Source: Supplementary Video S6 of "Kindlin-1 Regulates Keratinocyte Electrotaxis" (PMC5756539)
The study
The authors apply direct-current electric fields of physiological strength (up to 200 mV/mm) to cultured human keratinocytes and test what kindlin-1, a focal adhesion protein that binds integrins, does in their response. They use immortalized cells from a Kindler syndrome (KS) patient with FERMT1 (kindlin-1) mutations, into which forms of kindlin-1 are stably introduced.

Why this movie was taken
It compares two forms of kindlin-1. Top row: KS_WT, KS cells expressing wild-type kindlin-1 tagged with mCherry. Bottom row: KS_Delta_PH, KS cells expressing kindlin-1 lacking its pleckstrin homology (PH) domain, a proposed phospholipid-binding site. Left panels: transmitted light with a red overlay, apparently the mCherry tag; right panels: apparently the same fluorescence in grey. Both are in 200 mV/mm, field horizontal; - marks the cathode (left), + the anode (right). White arrowheads mark protrusions. The printed clock runs from 0 to 60 min. No scale bar is visible in the frames seen.

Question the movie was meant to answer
How do the protrusions, shape and movement of cells with each form of kindlin-1 behave in the field over time?

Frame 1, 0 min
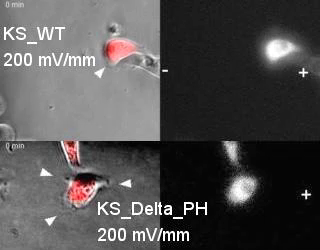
These are single human keratinocytes whose own kindlin-1 is defective, rescued with either full-length kindlin-1 or a form lacking the PH domain. Kindlin-1 binds integrin β tails and, with talin, activates integrins so that new protrusions can grip the matrix and carry traction. Its PH domain is thought to help hold it at phosphoinositide-containing membrane. In other work, skin wounds generate fields of 42–100 mV/mm, somewhat weaker than this one, and keratinocytes crawl toward the cathode (PMC4437307), probably because receptors and PI3K signalling become polarized and bias actin assembly to that side. The experiment asks whether a cell needs kindlin-1's membrane-binding domain to turn that cue into one stable front.

At the start, the wild-type cell already looks polarized: its broad edge faces the cathode, with one marked protrusion at the corner of that edge, and its body narrows toward the anode, where it meets an elongated neighbour. One frame cannot tell whether the field set this axis or the cell contact did. The ΔPH cell is compact, with three marked sites: thin processes on its cathode and anode sides and a faint protrusion pointing obliquely away from a tagged neighbour. No single front dominates. The mCherry signal fills both cell bodies, confirming expression, but this blurred widefield view resolves no focal adhesions, so it cannot show whether either protein is at the membrane.

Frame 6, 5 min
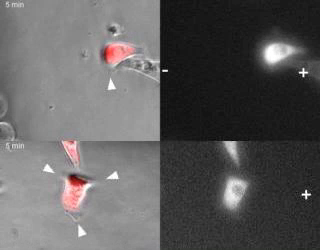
In these first five minutes the ΔPH cell remodels and moves more than the wild-type cell, but does not settle on one front. Its compact body lengthens across the field. The protrusion that pointed obliquely cathodally is succeeded by a thin, curved membrane sheet at the end away from its tagged neighbour, while the cathode- and anode-side processes at the other end persist. Actin is therefore probably still pushing at several sites, with none suppressing the others. Body and nucleus together shift toward the cathode by about a fifth of the cell's length, so this is real displacement rather than shape change alone. Directional sensing may therefore not be lost, though one step could also be chance or a pull from one anchor.

The wild-type cell hardly travels. It keeps its broad cathode-facing end and draws its anode side into a sharper taper, while its single marked protrusion lies on its flank, near the neighbour. Its front is thus not yet aligned with the field; polarity signalling may still be reorganizing, or contact may hold the cell back. In both cells a dimmer patch, probably the nucleus, suggests mostly cytoplasmic tag.

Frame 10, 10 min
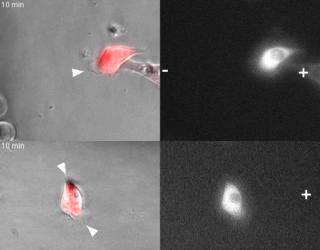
The wild-type cell is now bringing its protrusion into line with the field. The flank protrusion marked at 5 min is succeeded by a thin lamella on the cathode side, extending beyond the bright cell body, while the anode side stays drawn into a tail. The body keeps its size but turns oblique and moves diagonally, about as far across the field as toward the cathode. The front has thus turned before the path has. The neighbour still lies against the cell, so contact does not block this reorientation, though it may help steer the sideways motion. Probably actin assembly is concentrating at this edge, with integrin adhesions holding it; neither is visible here.

The ΔPH cell loses its two side processes but still does not form a cathodal front. It becomes a spindle lying largely across the field, with marked protrusions at opposite ends, the far one now leaning anodally. Its body moves mainly across the field, away from where the neighbour was before leaving view. Protrusions thus form and retract, but the cell does not choose between ends, perhaps because adhesions without the PH domain stabilize none of them. The departing neighbour may also have influenced its shape.

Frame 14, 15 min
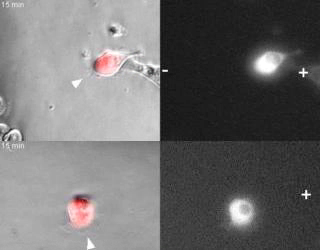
The wild-type cell is now moving its body up behind its cathodal front. The rear of the body advances about twice as far as the front, so the cell shortens into a teardrop, and the rear thins to a narrow tail still trailing beside the neighbour. This fits a front that holds while myosin contraction pulls the rear in, with release at the tail probably the slow step. The marked protrusion stays cathodal but tilts obliquely, and the body still travels nearly as far across the field as toward the cathode. The dim nuclear area sits rearward, with most tagged cytoplasm ahead of it, as in many migrating cells.

The ΔPH cell drops one of its two competing ends, rounds up and keeps a single marked, faint protrusion, pointing across the field. Its body follows that way and also slips toward the anode by about a quarter of its length, which cancels the whole cathodal gain of the first ten minutes and weakens my earlier suggestion that this gain reflected directional sensing. So it can briefly favour one front and move, but the field does not set that front's direction here. Its rounding suggests weakened or poorly sustained adhesion, though contraction alone could produce it.

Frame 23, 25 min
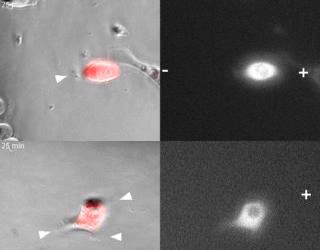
The wild-type cell has completed its first clean cycle of crawling. Its anodal tail releases within the first five minutes, so rear detachment is no longer holding it back, and the neighbour spreads a thin process into the space it leaves. The body then stretches into an ellipse along the field, because the cathodal edge keeps advancing while the rear now barely moves. Its single marked protrusion swings from oblique to almost directly cathodal, suggesting that the signalling that places actin assembly is still being steered by the field. The path lags behind this: over these ten minutes the body still moves as far across the field as toward the cathode.

The ΔPH cell re-spreads from its rounded state within five minutes, so it can still attach and protrude, but the single front of 15 min proves temporary. Three marked protrusions appear and compete, joined on one side by a curved sheet. One grows toward the cathode as a tagged taper, yet the body shifts anodally at least as far as the wild-type cell moves cathodally. Its fault therefore seems to be in choosing and stabilizing a front rather than in motility, though this is one cell.

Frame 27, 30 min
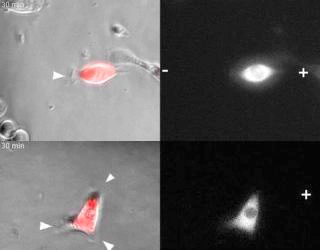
The wild-type cell is now crawling as a unit. Its ruffled lamella widens and extends almost directly toward the cathode, and the body and rear follow by similar distances, so protrusion and retraction are better coupled than at 25 min. The rear tapers, leaving faint strands that are probably retraction fibres still stuck to the matrix, while the neighbour spreads a broader lamella into the vacated area.

The ΔPH cell keeps all three marked protrusions and is stretched between them. Its body becomes a triangle, with one end drawn out across the field and a curved edge between the two processes at the other end, as expected of contractile cytoskeleton pulling on separate anchor points. That weakens my 10 min idea that its adhesions stabilize no protrusion; the missing step looks more like choosing one. Its anodal flank pulls in and the nucleus shifts slightly cathodally, reversing the earlier drift. The nucleus is now clearly dark, supporting a cytoplasmic tag, but the changed background rules out comparing brightness.

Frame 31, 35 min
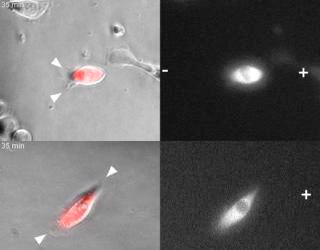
The wild-type cell abruptly speeds up toward the cathode, moving about two and a half times as far as in the previous five minutes and now almost straight along the field. Front and rear both make large advances, the rear slightly larger, so the body shortens a little and rounds off behind. The trailing strands are no longer evident and a clear gap separates the cell from its neighbour, so release of the last rear attachments may have removed a brake, though a polarity signal that builds slowly would look similar. The dim nuclear area now lies in the cathodal half of the body, having been rearward at 15 min, as if contraction behind it carries it forward. The single broad lamella gives way to two marked processes, both angled toward the cathode. A front can therefore split without the cell losing direction, probably because the field still confines actin assembly to that side.

The ΔPH cell resolves its three-way pull into two opposed ends. The anode-side corner withdraws and the triangle becomes an oblique spindle, with a broad end and faint sheet facing obliquely cathodally and a thin tip held anodally. Body and nucleus shift cathodally about as far as in the wild-type cell, so some directional response may remain, although losing one anchor could also produce this. Two protrusions alone do not distinguish the cells; their placement does.

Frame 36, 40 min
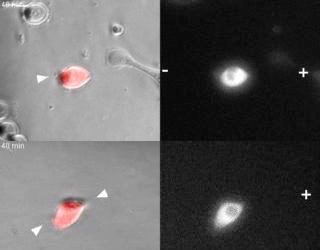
The wild-type cell resolves its split front and makes its largest cathodal step so far. The two oblique processes give way to a single marked protrusion pointing almost directly at the cathode. Front, nuclear area and rear all advance by similar distances, so protrusion, adhesion turnover and contraction now seem well matched. The body is a compact teardrop with a short rear point, and the stationary neighbour is left further behind, so pulling or pushing through contact cannot explain this step. One branch was probably outcompeted as actin assembly refocused on the cathode side.

The ΔPH cell also shifts cathodally, but mostly by shortening. Its thin anodal tip collapses into a blunt end and the nucleus moves cathodally, while the opposite end gains little ground. Marked protrusions remain at both ends. This is the third cathodal shift in a row, after a small one by 30 min and a large one by 35 min, and together they carry the cell well over half a body length. That supports some residual directional bias, yet recoil after weakened anodal adhesion would look the same, and no dominant front has formed.

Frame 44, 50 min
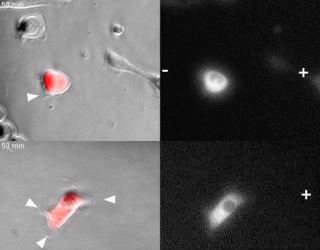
The wild-type cell crawls on steadily toward the cathode, covering more than half its own length in ten minutes. The rear advances somewhat further than the front, so the pointed back rounds off and the body becomes shorter and broader across the field, with a wide, ruffled cathodal edge. Its one marked protrusion appears first at one corner of that edge, then at the other. Actin assembly is therefore probably shifting along a single front, with the anodal side staying quiet.

The ΔPH cell slips slightly cathodally at first, then its body stalls as it re-stretches obliquely. It regrows a thin anodal process, and its other end divides into a cathode-facing corner and a second process. The three-way competition of 25–30 min has thus returned. The anodal collapse at 40 min was not a lasting commitment, and the stall weakens the case for residual directional bias. The PH domain may help keep one protrusion site dominant, though one cell cannot establish this.

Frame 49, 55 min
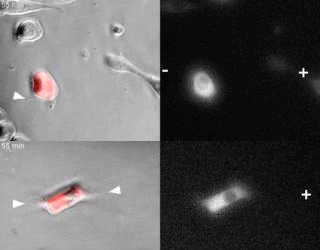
The wild-type cell takes another large step toward the cathode, covering nearly half its length along the field in five minutes. Front, nuclear area and rear advance almost equally, so front extension and rear release still keep pace. The body lengthens across the field, with a rounded back and no visible trailing tail. Its marked process now reaches cathodally from one corner of the front, probably because actin assembly is still shifting along one permitted side.

The ΔPH cell moves too, but mainly across the field, with no clear net gain toward either pole. It loses the third process, swings closer to the field axis and stretches between marked cathodal and anodal processes. Probably that third anchor released and contraction pulled the body toward the line between the other two. This again points to poor selection of one front rather than immobility. The cell might sense the field's axis but not its direction, though tension between two anchors would align it equally well.

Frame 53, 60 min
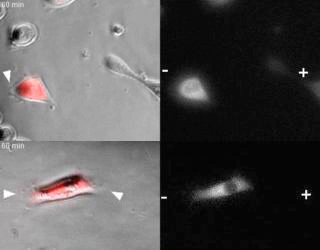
The wild-type cell ends the hour still crawling toward the cathode, but one rear corner now lags. Its front advances about half a cell length and sharpens to a marked cathodal process. The nuclear area and most of the back follow, while the corner that had faced across the field draws out into a short tail. The oval therefore becomes a teardrop again, probably because a few rear adhesions, or the small particle beside them, resist contraction. Rear release can thus slip out of step without the front losing its direction.

The ΔPH cell instead extends at both ends, with marked processes facing cathode and anode. Its body becomes longer and thinner and turns closer to the field axis, while the nucleus shifts across the field but hardly along it. Protrusion and grip evidently remain possible, but opposing ends largely cancel as displacement. This fits a role for the PH domain in making one front dominant, though alignment alone cannot separate axis sensing from tension between two anchors.

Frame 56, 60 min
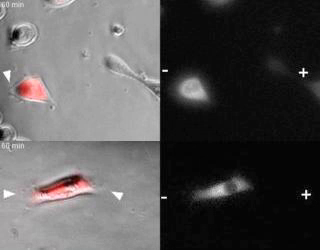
Neither cell changes here: the clock stays at 60 min and both outlines, their marked processes and the ΔPH nucleus hold exactly in place, so this is the same time point held on screen and not a pause in migration. It adds no evidence about whether the wild-type cell's lagging rear corner will release, or whether either end of the stretched ΔPH cell will win.

The hour therefore ends with the wild-type cell led by one cathodal process and the ΔPH cell drawn out between opposed cathodal and anodal ones. That contrast is consistent with kindlin-1's PH domain helping one field-facing front to dominate. How it would do so, perhaps by holding kindlin-1 at phosphoinositide-rich membrane where it can activate integrins, remains a guess, because neither adhesions nor membrane recruitment can be seen in these two cells.

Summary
A keratinocyte crawls in an electric field by keeping one front pushing and gripping on the cathode side while its rear contracts and lets go. Kindlin-1, which helps activate integrins, probably helps that front hold.

The wild-type cell turned its protrusion toward the cathode by 10 min and trailed a tail beside its neighbour at 15 min, which it had freed by 20 min. Until then it moved as far across the field as along it. It sped up abruptly between 30 and 35 min, when its front split without loss of direction; the front was single again by 40 min. By 60 min it had travelled nearly two and a half body lengths toward the cathode and about one sideways.

The ΔPH cell protruded, retracted and re-spread throughout, so it was not inert. It rounded up with one marked protrusion at 15 min, was pulled three ways at 20–30 min and again at 50 min, and was stretched between opposed ends at 35 and 60 min. It drifted anodally from 10 to 25 min, then cathodally by about three-quarters of a body length from 25 to 45 min, then stalled along the field. Its net cathodal shift was about half a body length. Debris stays put in both fields, so these displacements are real.

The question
Partly answered. With wild-type kindlin-1, one protrusion is marked at every time point except 35 min, nearly always on the cathode side, and cathodal movement never reverses. With ΔPH kindlin-1, two or three protrusions are marked at every time point except 15 min, shape keeps switching, and direction reverses. This supports a role for the PH domain in front dominance, but the cathodal run at 25–45 min means some directional bias may remain. One cell per form cannot establish it, and this movie has no field-off or uncorrected control. In the study's companion movies, all six tracked KS_WT cells make net progress in the direction normal keratinocytes take, whereas uncorrected KS cells wander and cluster, and one ends stretched between opposed processes much like this ΔPH cell. The movie shows neither adhesions nor membrane binding, so the mechanism stays open.

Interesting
1. The wild-type cell gains cathodal ground nearly three times as fast after 35 min as before 15 min, partly because it stops moving diagonally; its speed along the path roughly doubles. The change comes in one step at 30–35 min, as its last trailing strands disappear, not gradually. Release from neighbour and matrix may remove drag, or polarity may take time to build. The speed-up is clear, its cause uncertain. Compare isolated and touching cells, and reverse the field mid-run.

2. The ΔPH nucleus stays in the anode-side half at every time point, with most cytoplasm cathodal, as in a cell with a rear. Yet the wild-type nucleus, rearward until 15 min, lies in the cathodal half from 35 to 55 min, when that cell crawls best. A rearward nucleus is therefore not a sign of successful cathodal polarity here; fast crawling may push the nucleus forward. Moderate confidence in the pattern, low in the meaning. Track nucleus, centrosome and a PI3K reporter in many cells, with the field on and off.

3. The wild-type cell's neighbour, with much fainter signal, extends cathodally by 35 min, then narrows without travelling. Directed crawling may need enough kindlin-1, though the signal could be bleed-through and the cell may simply be anchored elsewhere. Low confidence. Relate tag intensity to directedness across many cells, or titrate expression with an inducible promoter.

